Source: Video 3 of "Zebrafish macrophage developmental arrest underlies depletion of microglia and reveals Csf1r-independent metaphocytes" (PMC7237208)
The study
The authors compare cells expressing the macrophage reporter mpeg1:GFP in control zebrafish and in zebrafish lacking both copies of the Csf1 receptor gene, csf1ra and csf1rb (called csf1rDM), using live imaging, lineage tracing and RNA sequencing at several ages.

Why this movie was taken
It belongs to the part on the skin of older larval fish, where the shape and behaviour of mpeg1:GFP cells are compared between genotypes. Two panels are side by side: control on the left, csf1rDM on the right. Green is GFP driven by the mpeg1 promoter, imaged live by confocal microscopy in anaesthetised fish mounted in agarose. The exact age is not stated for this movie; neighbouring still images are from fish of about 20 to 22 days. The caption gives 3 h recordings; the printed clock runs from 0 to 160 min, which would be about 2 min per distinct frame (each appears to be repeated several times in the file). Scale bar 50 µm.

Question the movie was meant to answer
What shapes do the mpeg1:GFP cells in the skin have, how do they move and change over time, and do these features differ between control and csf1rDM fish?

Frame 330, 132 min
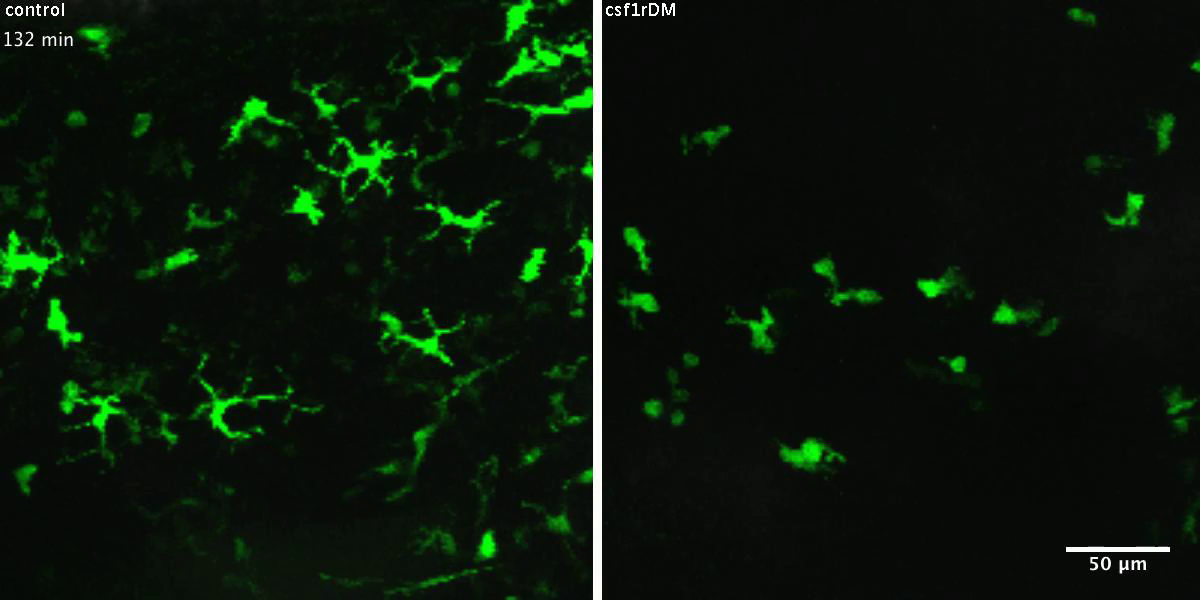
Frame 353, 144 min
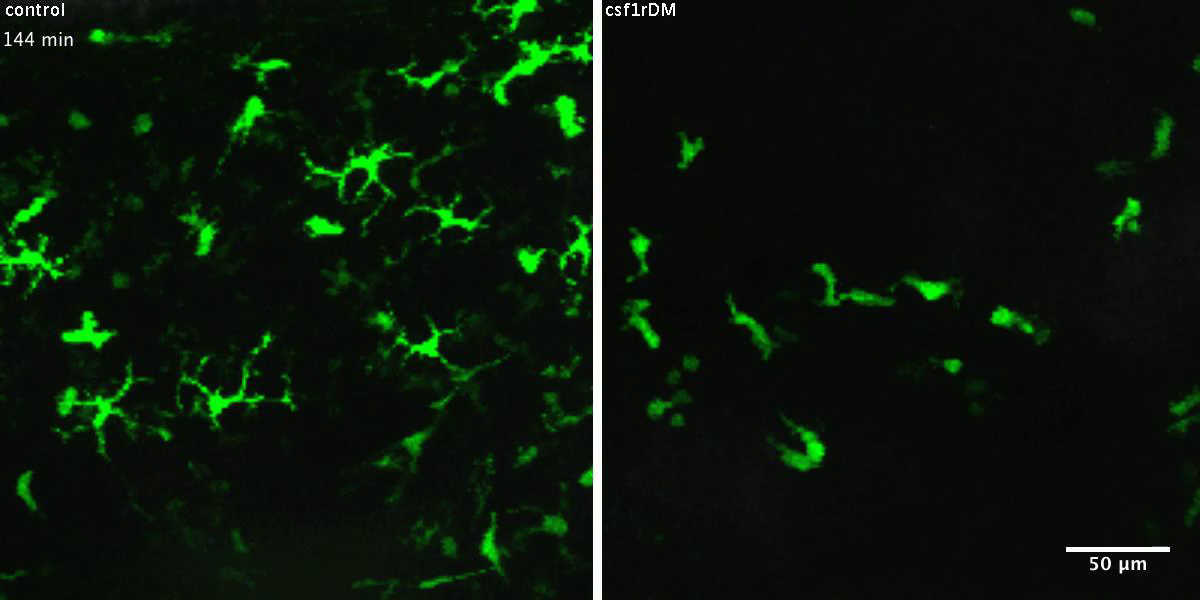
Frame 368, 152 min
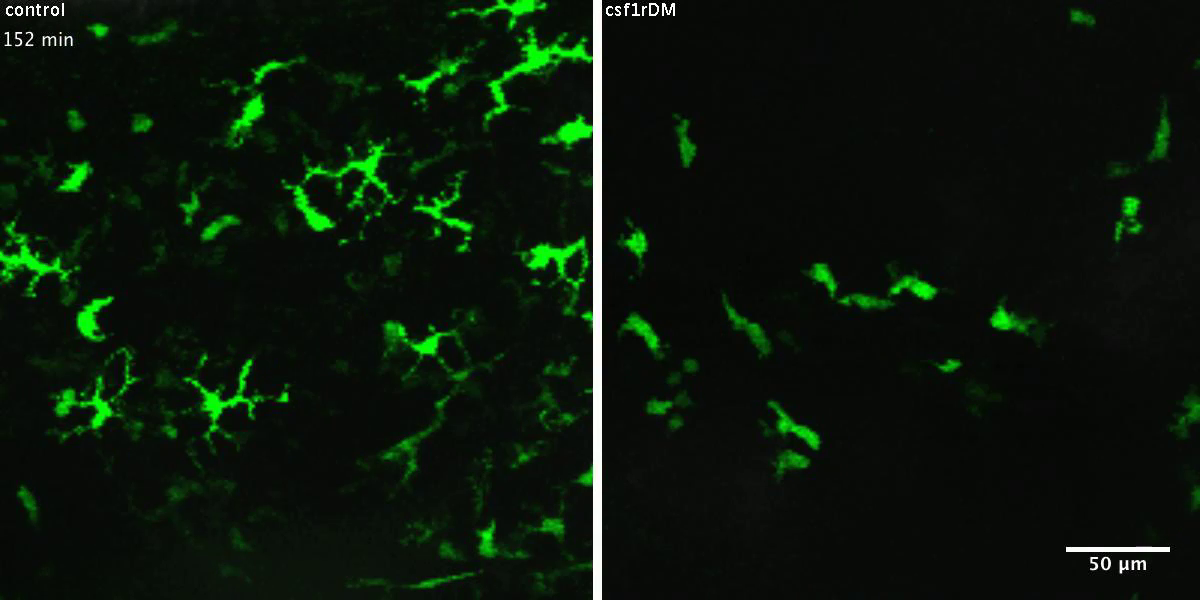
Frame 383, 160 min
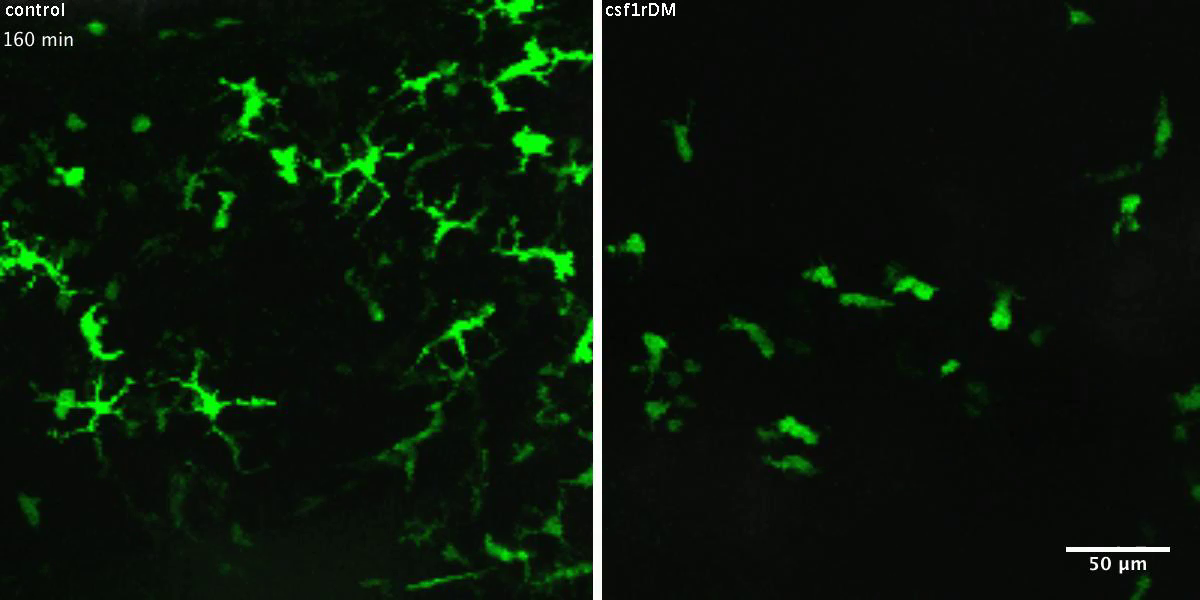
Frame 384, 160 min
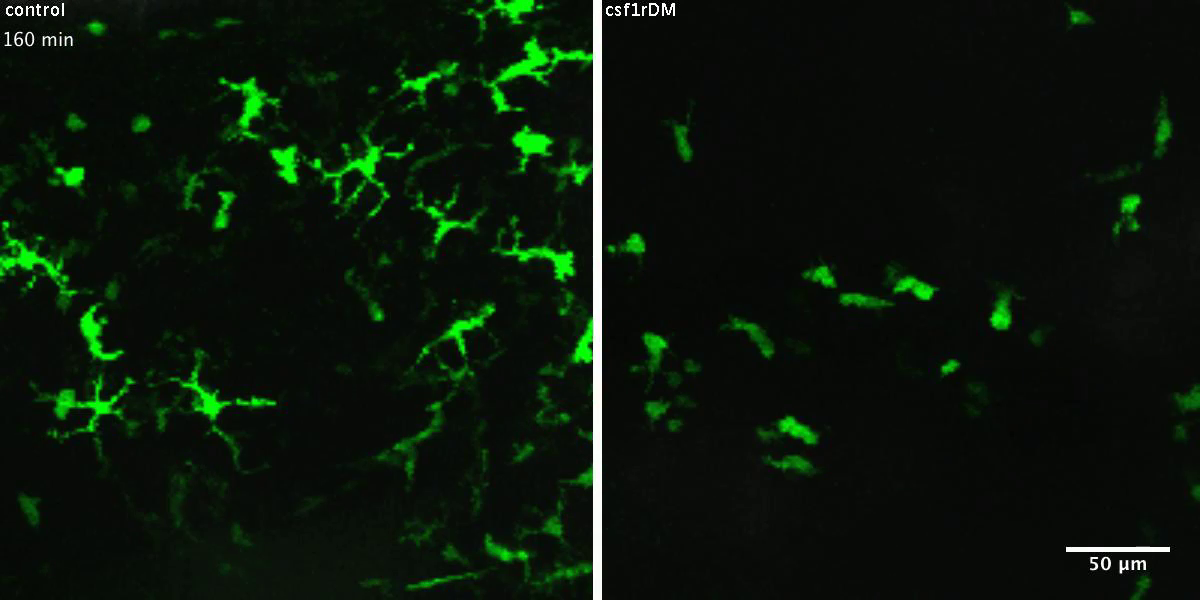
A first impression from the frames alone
A compact cell leaves one Langerhans cell, reaches a second branched cell and can no longer be told apart from it. Frames: the compact cell that lay beside the second outlined Langerhans cell from about 84 to 116 min moves away. It touches an arm of another branched cell by 148 min and merges with its outline by 152 min. At 160 min only a bright body with one long arm remains, and no separate compact cell is visible. Every other followed contact between a compact and a branched cell ended with two visible cells. Established work cited in my summary describes metaphocytes dying and being eaten by Langerhans cells. Inference: this is the one contact here that could be uptake, fusion or a lasting junction, but the compact cell could also have stretched into the arm or slid over its partner.

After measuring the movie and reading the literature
Two touching skin immune cells blur together
In the last 12 minutes of the film a compact cell meets a branched immune cell and the two can no longer be told apart, but two of two other merged pairs checked in the same film came apart again, so this single event does not show that one cell ate or fused with the other.

Does a compact, fast skin cell (probably a metaphocyte, by shape only) get eaten by, or fuse with, a branched Langerhans-like cell at the end of the control film? The tests that would decide this - slices, a second colour, a death reporter, later frames - cannot be run here. This is one event in one fish.

The meeting is real. The compact cell leaves the second outlined Langerhans cell after about 116 min and joins another branched cell's outline at 148 min. The film updates every 4 min, so only four joined images exist. Two thick bodies are present until 144 min; at 156 min there is one at every threshold, and at 160 min one main body with, at the lower thresholds only, a small second piece. The first reader was right that no separate compact cell can be made out at the end.

What this means is much weaker. Joined area and summed green stay within about 10% of the two cells' total, but many pixels are clipped and one cell was cut by the panel edge, so that neither proves nor excludes uptake. Against my reading, the thick area falls from 423 to 288 px and the body count from two to one. I first took the remaining body, on the compact cell's path, as the compact cell; a check showed branched cells alone give bodies as large as 307 px, so that identification is not secure.

The useful comparison is other mergers in the same film. Two of two measured pairs join and later separate. In the mutant panel two amoeboid cells share one outline for most of 76-144 min and one thick body for 124-144 min, then part. In the control, a dimmer compact cell joins the second outlined Langerhans cell from 84 to about 120 min, with one body or none at 112-120 min, and is separate at 156 min. A third contact, with the upper branched cell at about 96-112 min, parts by 116 min by eye. A 12-min merger at the end of a recording is therefore not distinctive.

No rounding, fragments or dimming precede contact. The source paper uses the film for shape and motility and no opened figure shows a contact outcome. Uptake of dying metaphocytes is cited from Lin et al. 2019 in PMC10110399; this film neither supports nor refutes it. I put intact cells overlapping or touching at about 78%, and uptake or fusion of a healthy cell at about 7%.

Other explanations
1. Uptake of the compact cell (0.07). For: body count drops to one; zebrafish Langerhans cells eat debris, and metaphocyte apoptosis followed by uptake is cited in PMC10110399. Against: no rounding, fragments or dimming before contact at 4-min sampling. Not excluded.
2. Fusion (0.03). For: additive area and signal, one body. Against: known-intact joined pairs can also show one outline and one body; no mixing test possible.
3. Lasting junction (0.08). For: both cells send arms towards each other at 140-148 min. Against: only 12 min, nothing on persistence.
4. Within the intact-cell reading, slide-through (compact body ends on the right, branched cell on the left) versus the compact cell stretching into the left arm: not separable; slide-through fits the path better but the size test is non-specific.
5. One cell leaving the imaged depth (0.04): little evidence of signal loss, but clipping and edge cut make that weak.
6. Drift, splice or bleaching: rejected.

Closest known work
PMC10110399 (opened) is nearest: zebrafish Langerhans cells engulf axon debris; it cites Lin et al. 2019 for metaphocytes passing soluble antigen to Langerhans cells by apoptosis-phagocytosis. Same cell types; here no death is seen. Lin et al. 2019 itself was not found in the searches.
PMC7237208 (source, opened): same movie, no contact outcome.
PMC12516128 (opened): Langerhans cells reach and engulf laser-damaged keratinocyte debris, mostly with one long dendrite; target is damaged, not motile.
PMC6017808 (opened): Langerhans cell origin; nothing relevant in the passages returned.
Left as new: nothing established; only an unresolved single contact.

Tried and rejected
Repeats, splices, drift, bleaching: do not explain it. Summed green as an uptake test: insensitive, as clipped pixels are many and an intact pair ranges 128-182 while joined. Thick-body size as proof that the compact cell persists: I used this at first and rejected it after the specificity test, since branched cells alone reach 307 px. Thick-body count as proof of loss: rejected, since in 2 of 2 intact pairs it also falls to one or none and recovers. Videos 1 and 2: wrong stage and scale.

